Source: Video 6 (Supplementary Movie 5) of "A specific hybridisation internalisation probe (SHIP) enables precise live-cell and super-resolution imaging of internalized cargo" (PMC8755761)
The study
The authors adapt to microscopy an assay meant to tell internalised from surface-bound ligand, using A20 D1.3 mouse B lymphoma cells and antigen uptake through the IgM B cell receptor. Anti-IgM, a surrogate antigen, carries a fluorescent single-stranded DNA probe (ATTO-FIP-IgM). A complementary quencher oligo (QP), added to the medium, is designed to quench probe it can reach outside the cell.

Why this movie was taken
It is part of the live-imaging tests with endosomal markers. A cell expressing GFP-Rab5 (early endosome marker) sits on fibronectin, was labelled with ATTO-FIP-IgM on ice, then warmed to 37°C for 5 min before recording. Left: ATTO-FIP-IgM (magenta); middle: GFP-Rab5 (cyan); right: merge. Spinning disk confocal, one slice, one frame every 5 s; clock 05:00 to 12:15 (min:s after warming). QP is added during recording; the legend's time is inconsistent ("after 2:50 min (5:50)"). Scale bar 5 µm.

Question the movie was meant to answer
Where is the antigen signal relative to GFP-Rab5 over time, and how does each channel look before and after QP addition?

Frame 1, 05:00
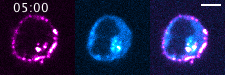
The B cell is partway through antigen uptake, with receptor-bound anti-IgM both on its surface and inside. Anti-IgM crosslinks the IgM B cell receptor; in B cells generally, this triggers signalling, receptor clustering and endocytosis by both clathrin-mediated and antigen-induced, clathrin-independent routes (PMC8419706), and the vesicles then fuse with early endosomes. Rab5 in its GTP-bound form sits on those membranes and recruits tethering and fusion effectors, while inactive Rab5 is held in the cytosol. Cargo is later recycled or sent on for degradation and peptide loading onto MHC II.

Cold labelling confined antigen to the surface, so the deep puncta probably entered during five minutes of warming. Much ATTO-FIP-IgM still outlines the plasma membrane as puncta, with larger patches on the side nearest the internal puncta, consistent with receptor clustering. GFP-Rab5 fills the thin cytoplasm around a large dark nucleus and concentrates in a cluster beside it, probably early endosomes gathered near the microtubule-organising centre. The internal antigen lies in and against this cluster: one punctum overlaps its brightest Rab5 spot, while the largest sits at its edge, so the match is partial.

Position in one slice cannot exclude a deep invagination still open to the medium. QP will test this: reachable probe should dim, enclosed probe should stay bright, and GFP-Rab5, having no probe strand, should be unaffected.

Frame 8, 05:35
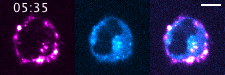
The B cell keeps its antigen moving in both places. Deep in the cytoplasm, the antigen compartments remain beside the nucleus with the Rab5 cluster but rearrange within seconds. By 05:05 a small punctum shows against the largest one, and at 05:10 it lies apart, nearer the plasma membrane and with no clear Rab5 enrichment; by 05:20 it is gone from the slice. It could be a carrier leaving an endosome or a separate vesicle crossing the plane. The remaining puncta draw together, now more clearly within the GFP-Rab5 cluster, which fits antigen reaching early endosomes. The largest becomes smaller and dimmer, perhaps by losing cargo or tilting out of focus; bleaching alone is unlikely, since surface clusters stay bright.

At the surface, antigen stays unevenly clustered without becoming measurably patchier overall, but one bright cluster appears by 05:05 on the side opposite the endosomes and keeps brightening to 05:35. Crosslinked receptors are probably coalescing there, though membrane movement through the plane may contribute. Mean surface probe is unchanged from 05:00 to 05:35, so there is no sign of quenching yet.

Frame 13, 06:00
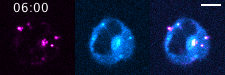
Quencher has evidently reached the B cell, separating antigen still exposed to the medium from antigen sealed inside. ATTO-FIP-IgM lines the membrane strongly through 05:50, weakens by 05:55 and is nearly gone all around the cell at 06:00. That is too fast and widespread for endocytosis; with GFP-Rab5 and deep antigen retained, bleaching or focal drift is unlikely. QP hybridising to accessible probe fits best, and supports the legend's 5:50. The receptors and antigen presumably remain on the surface, merely dark.

The deep puncta rearrange and gather at the brightest Rab5 spot, overlapping it strongly from 05:50. Their survival argues against an open invagination and for enclosed antigen in early endosomes, perhaps clustering or fusing. Two small surviving peripheral puncta lie at or beside Rab5 spots, so they may be newly formed endosomes. Another, just inside the membrane, lacks clear Rab5 and could be a vesicle that has not acquired it. The large cluster opposite the endosomes dims but persists at the cell edge without clear Rab5: partly internalised, or incompletely quenched.

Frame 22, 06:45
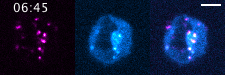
The B cell now holds its protected antigen in several separate early endosomes that keep moving beside the nucleus. The compact antigen mass at the Rab5 cluster loosens into smaller puncta by 06:15. From 06:20 some lie in a line along the nuclear edge, and by 06:45 three bright puncta sit in or against the cluster, with two more below it, mostly overlapping Rab5 spots. The earlier gathering was therefore probably transient crowding rather than fusion into one lasting compartment. Motor-driven movement on microtubules, with fusion and fission, could produce this, though endosomes also cross the slice.

Two antigen puncta sit just inside the membrane on the endosome side at 06:15. At 06:25 a bright punctum with some Rab5 lies about 1 µm further in, while a dimmer one remains at the edge. That fits inward transport at roughly 0.2–0.3 µm per second, though one 5 s step leaves its identity unsure.

The membrane outline stays dark, so quenching holds. The persistent cluster at the opposite edge shrinks and dims, still without clear Rab5, leaving its enclosure uncertain. The dark nuclear area also narrows by about 06:35, so the slice is probably starting to shift through the cell.

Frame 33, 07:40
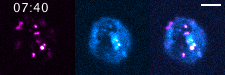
The B cell keeps much of its protected antigen in Rab5-positive endosomes, both beside the nucleus and in outlying cytoplasm. Two antigen puncta at the lower end of the Rab5 cluster converge by 07:00, resolve again at 07:10, then stay pressed together; at 07:40 a large bright one still has a smaller neighbour. This fits endosomes tethering, perhaps partly fusing, as Rab5 effectors promote, but the slice cannot show whether contents mixed. A bright, Rab5-rich endosome at the cluster's other end moves about 1 µm toward the membrane by 07:30 and has left the slice by 07:40, so traffic is not all inward.

Farther out, antigen and Rab5 coincide in puncta near the membrane at 07:10–07:25 and on the far side of the nucleus until about 07:20, so early endosomes are not confined to the central cluster. As the nuclear outline shrinks, antigen puncta appear where it lay. One has no Rab5 enrichment at 07:15–07:20, but by 07:30 it and a second stand at nearly twice the Rab5 level around them, so these are early endosomes too. The cell has probably shifted through the plane, so Rab5 arrival and entry into focus cannot be told apart.

The antigen cluster at the opposite edge becomes two-lobed, still without matching Rab5. The rest of the membrane stays dark, so quenching holds.

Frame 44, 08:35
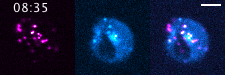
The B cell is moving some outlying antigen endosomes inward and spreading protected antigen through its Rab5 compartment. Below the main cluster, a Rab5-positive antigen punctum travels from about 1.3 to 2.3 µm beneath the membrane between 07:50 and 08:10, loses most of its Rab5 contrast, then fades by 08:25. Another punctum with some Rab5 appears just inside the membrane at 08:05 and may be the one seen about 1 µm farther from there at 08:15, though it dims in between. Inward transport on microtubules is probable for the first. By contrast, an antigen punctum on a Rab5 spot near the membrane at 07:50 nearly vanishes at 07:55 and returns at 08:00 at about the same depth, so it is probably bobbing through the slice rather than moving inward or merging.

Within the cluster, antigen that was faint at 07:50 becomes several distinct, Rab5-overlapping puncta. The large bright endosome shifts toward the cluster's centre by 08:25; by 08:35 a dimmer, elongated antigen structure with little Rab5 lies there. That could be fission, tubulation or Rab5 loss during maturation, but movement through the slice could also explain it.

Antigen also accompanies Rab5 across the nucleus from 08:10. The edge cluster compacts, still without matching Rab5, while the remaining membrane stays dark, so quenching holds.

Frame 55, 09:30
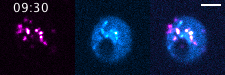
The B cell keeps feeding outlying antigen into its perinuclear early endosomes, where contacts form and break within seconds. Two Rab5-positive antigen puncta brighten between the cluster and the membrane by 08:50. The inner one moves inward after 09:10, about 1 µm in 20 s, and lies against the cluster's lower end at 09:30. The outer instead appears to slide along beneath the membrane, roughly 2 µm by 09:15, keeping about 1 µm deep for most of the way, then fades, probably leaving the slice. Neighbouring early endosomes thus take different routes.

Within the cluster, two endosomes come together by 09:10 and are separate again by 09:15, suggesting tethering or brief contact rather than lasting fusion. Another antigen compartment shifts toward the far edge, appears as two puncta at 09:20 and as one elongated body at 09:30, so its fusion or fission is unresolved.

The low-Rab5 structure of 08:35 gives way by 08:45 to a bright, Rab5-overlapping endosome there, weakening the case for Rab5 loss during maturation. Rab5 spots with little antigen show that not every early endosome carries detectable probe. The edge cluster brightens by about half, still without matching Rab5. More enclosed antigen joining it or a shift into focus would explain this better than surface probe, which should stay dark; the remaining membrane does.

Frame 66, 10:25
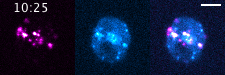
The B cell redistributes antigen endosomes between its centre and periphery, and more of its outer cytoplasm now shows Rab5. Bright antigen compartments line up between the edge cluster and the perinuclear endosomes by 09:40–10:00. By 10:25 a bright, Rab5-overlapping compartment abuts the edge cluster, whose outer part still lacks matching Rab5. Outward transport along a microtubule is possible, but contact does not show fusion or settle whether the cluster is enclosed.

On the other side, a faint antigen punctum near the membrane gains a clear Rab5 spot by 09:50, and both brighten through 10:25. It could be recruiting Rab5 and fusing with other endosomes, or entering focus. Fresh uptake of unquenched surface antigen is less likely, because probe already bound to QP should enter dark.

That also complicates the Rab5 puncta appearing around the periphery from 10:05 without detectable antigen: they may carry quenched antigen or other cargo. The fading nuclear outline suggests the slice has shifted too. Centrally, antigen splits into dimmer puncta over a broad Rab5 cluster, consistent with dispersal or fission.

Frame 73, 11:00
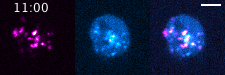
The B cell is breaking up a peripheral antigen endosome and probably drawing part of it toward the centre. The bright Rab5-positive compartment near the membrane elongates by 10:35 and resolves into two puncta by 10:40. By 10:50 antigen puncta form a row from there to the perinuclear cluster, several with matching Rab5 spots, and by 11:00 the inner ones lie close to the cluster. Such stretching, splitting and alignment fits fission with transport along a microtubule, although separate endosomes entering the slice could add to the row. That caution matters here: the nuclear shadow beside the endosomes shrinks and is essentially gone by 11:00, so the slice now passes through a different level of the cell.

On the opposite side, the Rab5-positive compartment touching the edge cluster extends inward by 10:40. It is smaller and apart from the cluster at 11:00, so that contact produced no lasting merger visible here; the cluster still lacks matching Rab5.

Centrally, Rab5 concentrates around bright antigen, while antigen just below has little Rab5. Maturation is possible, but 08:35 shows such mismatches can be brief. The rest of the membrane remains essentially dark.

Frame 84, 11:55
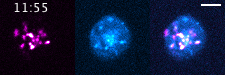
The B cell briefly links a peripheral early endosome to its central antigen compartments, then draws it slightly inward. At 11:25 a bright Rab5-positive antigen punctum appears about 1.5 µm from the membrane, where only faint antigen showed at 11:15–11:20. A thin antigen-bearing strand with Rab5 joins it to the cluster by 11:30, fades after 11:35 and is broken by 11:45. The punctum becomes an elongated compartment and shifts inward by about 0.7 µm. A tubule or row of vesicles on a microtubule could connect the two; nothing shows antigen being pulled outward or delivered to the surface, and the bright punctum may have entered from another level.

Below the cluster, a Rab5 spot with little antigen stays near the membrane until 11:15, then lies about 1.3 µm further in at 11:20 with antigen signal, and reaches the lower antigen compartment by 11:45, consistent with early-endosome docking or fusion.

Toward the edge cluster, the Rab5-positive compartment disperses by 11:20. Smaller antigen puncta then line up and join a bright central compartment that has elongated by 11:55. That compartment has relatively little Rab5 throughout, so maturation is plausible but unproven. In A20 D1.3 cells, antigen is known to occupy compartments of mixed early and late identity (PMC10649364), so low Rab5 need not mark a simple stage. The edge cluster persists, with a faint Rab5 signal from 11:35; the remaining membrane stays dark.

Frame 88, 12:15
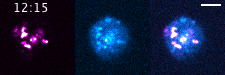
The B cell is packing its central antigen compartments into several compact, bright groups. The elongated central compartment meets a neighbouring punctum by 12:00, compacts and shifts toward the edge cluster, then touches another antigen body by 12:10; by 12:15 they form one bright, irregular structure. Below, an outlying punctum closes on the paired lower compartment, while two perinuclear puncta draw together. Rab5-dependent tethering with microtubule transport would explain this, but earlier contacts came apart, and the number of resolvable antigen foci barely falls, so fusion is unproven.

Rab5 spots become clear along the enlarging structure by 12:10–12:15, weakening the earlier suggestion that this low-Rab5 compartment was maturing. They could reflect Rab5 recruitment, contact with Rab5-rich endosomes or entry into the slice.

The edge cluster fades. Weak Rab5 there reaches about 1.4 times the level along the rest of the periphery at 12:05, then drops back, so an association is possible but enclosure remains unresolved. About six minutes after QP acted, the rest of the membrane is still dark, yet antigen signal in the slice is roughly two and a half times its 06:00 level. Antigen taken up after quenching should arrive dark, so the slice has probably moved into an endosome-rich part of the cell.

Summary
The B cell internalises antigen through its B cell receptor: anti-IgM crosslinks the receptor, and endocytosed complexes enter endosomes where Rab5 organises tethering and fusion. At 05:00, after five minutes of warming, antigen lay both in surface clusters and in deep puncta beside the nucleus, in and against the main GFP-Rab5 cluster. Between 05:50 and 06:00 surface antigen signal fell to about a tenth outside one persistent cluster, while deep puncta kept their brightness. Quencher binding exposed probe explains this best: in the study's Supplementary Video 1, ATTO-FIP-IgM vanishes from the surface just as fast while AF488 anti-IgM stays.

The protected compartments kept moving. They crowded together near 06:00, separated by 06:45, and a few outlying puncta shifted inward by about 1 µm (07:50–08:10, 09:10–09:30), while others slid along the membrane or moved outward. A peripheral compartment split at 10:35–10:40, and a strand briefly joined another to the centre at 11:30. By 12:15 antigen formed several compact, bright groups. Microtubule transport, Rab5-dependent tethering and fission probably drove this, but the slice also shifted: the nuclear shadow was essentially gone by 11:00 and the cell section narrowed from about 12 to 10.6 µm. Some appearances and losses are therefore not real trafficking.

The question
Largely answered for this cell. Before quenching (05:00), antigen is mostly at the surface, with a few internal puncta in or beside the Rab5 cluster. After it (06:00 onward), the surface outline is nearly gone and the remaining antigen is mainly internal. From then on, 56% of antigen puncta lie within about 0.4 µm of a Rab5 spot, against 13% when antigen is compared with Rab5 30 s later, so much of the association is genuine. It shows no steady trend. Overlap is incomplete: some antigen has little Rab5 (08:35), and only about 41% of Rab5 spots carry detectable antigen. GFP-Rab5 shows no matching drop at 05:50–06:00; later it redistributes as the slice shifts. One slice of one cell cannot separate maturation from movement.

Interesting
1. The antigen cluster at the edge opposite the original endosomes keeps nearly half its signal at 06:00, dims until about 07:15, brightens again by 09:40–10:25 and fades by 12:15. It mostly lacks matching Rab5, with only a faint signal from 11:35. Poor quencher access to a dense surface patch is less likely, since dense patches in Supplementary Video 1 lost most of their probe, and regained brightness fits enclosed antigen arriving or entering focus. It could be a pre-Rab5 or mixed-identity peripheral compartment, known in A20 D1.3 cells (PMC10649364), or a narrow-necked invagination. Persistence is clear, the cause unknown. Test with clathrin and membrane markers, z-stacks and an acid wash.

2. Antigen signal in the slice rises about two and a half times between 06:00 and 12:15, with bigger, brighter structures but about as many resolvable foci. Because newly internalised quenched antigen should be dark, the slice moving into an endosome-rich region is the likeliest cause, with clustering or fusion possibly adding. I am confident of the rise, not of fusion. Test with fast volumetric imaging, two antigen pulses in different colours for content mixing, Rab7 or LAMP1 co-imaging, and nocodazole.

3. Peripheral Rab5 puncta without detectable antigen become evident from 10:05. They may carry already-quenched antigen internalised after QP, or unrelated cargo, or have entered the slice. Confidence is low. Test with a second, unquenchable fluorophore on the same anti-IgM and a transferrin comparison.

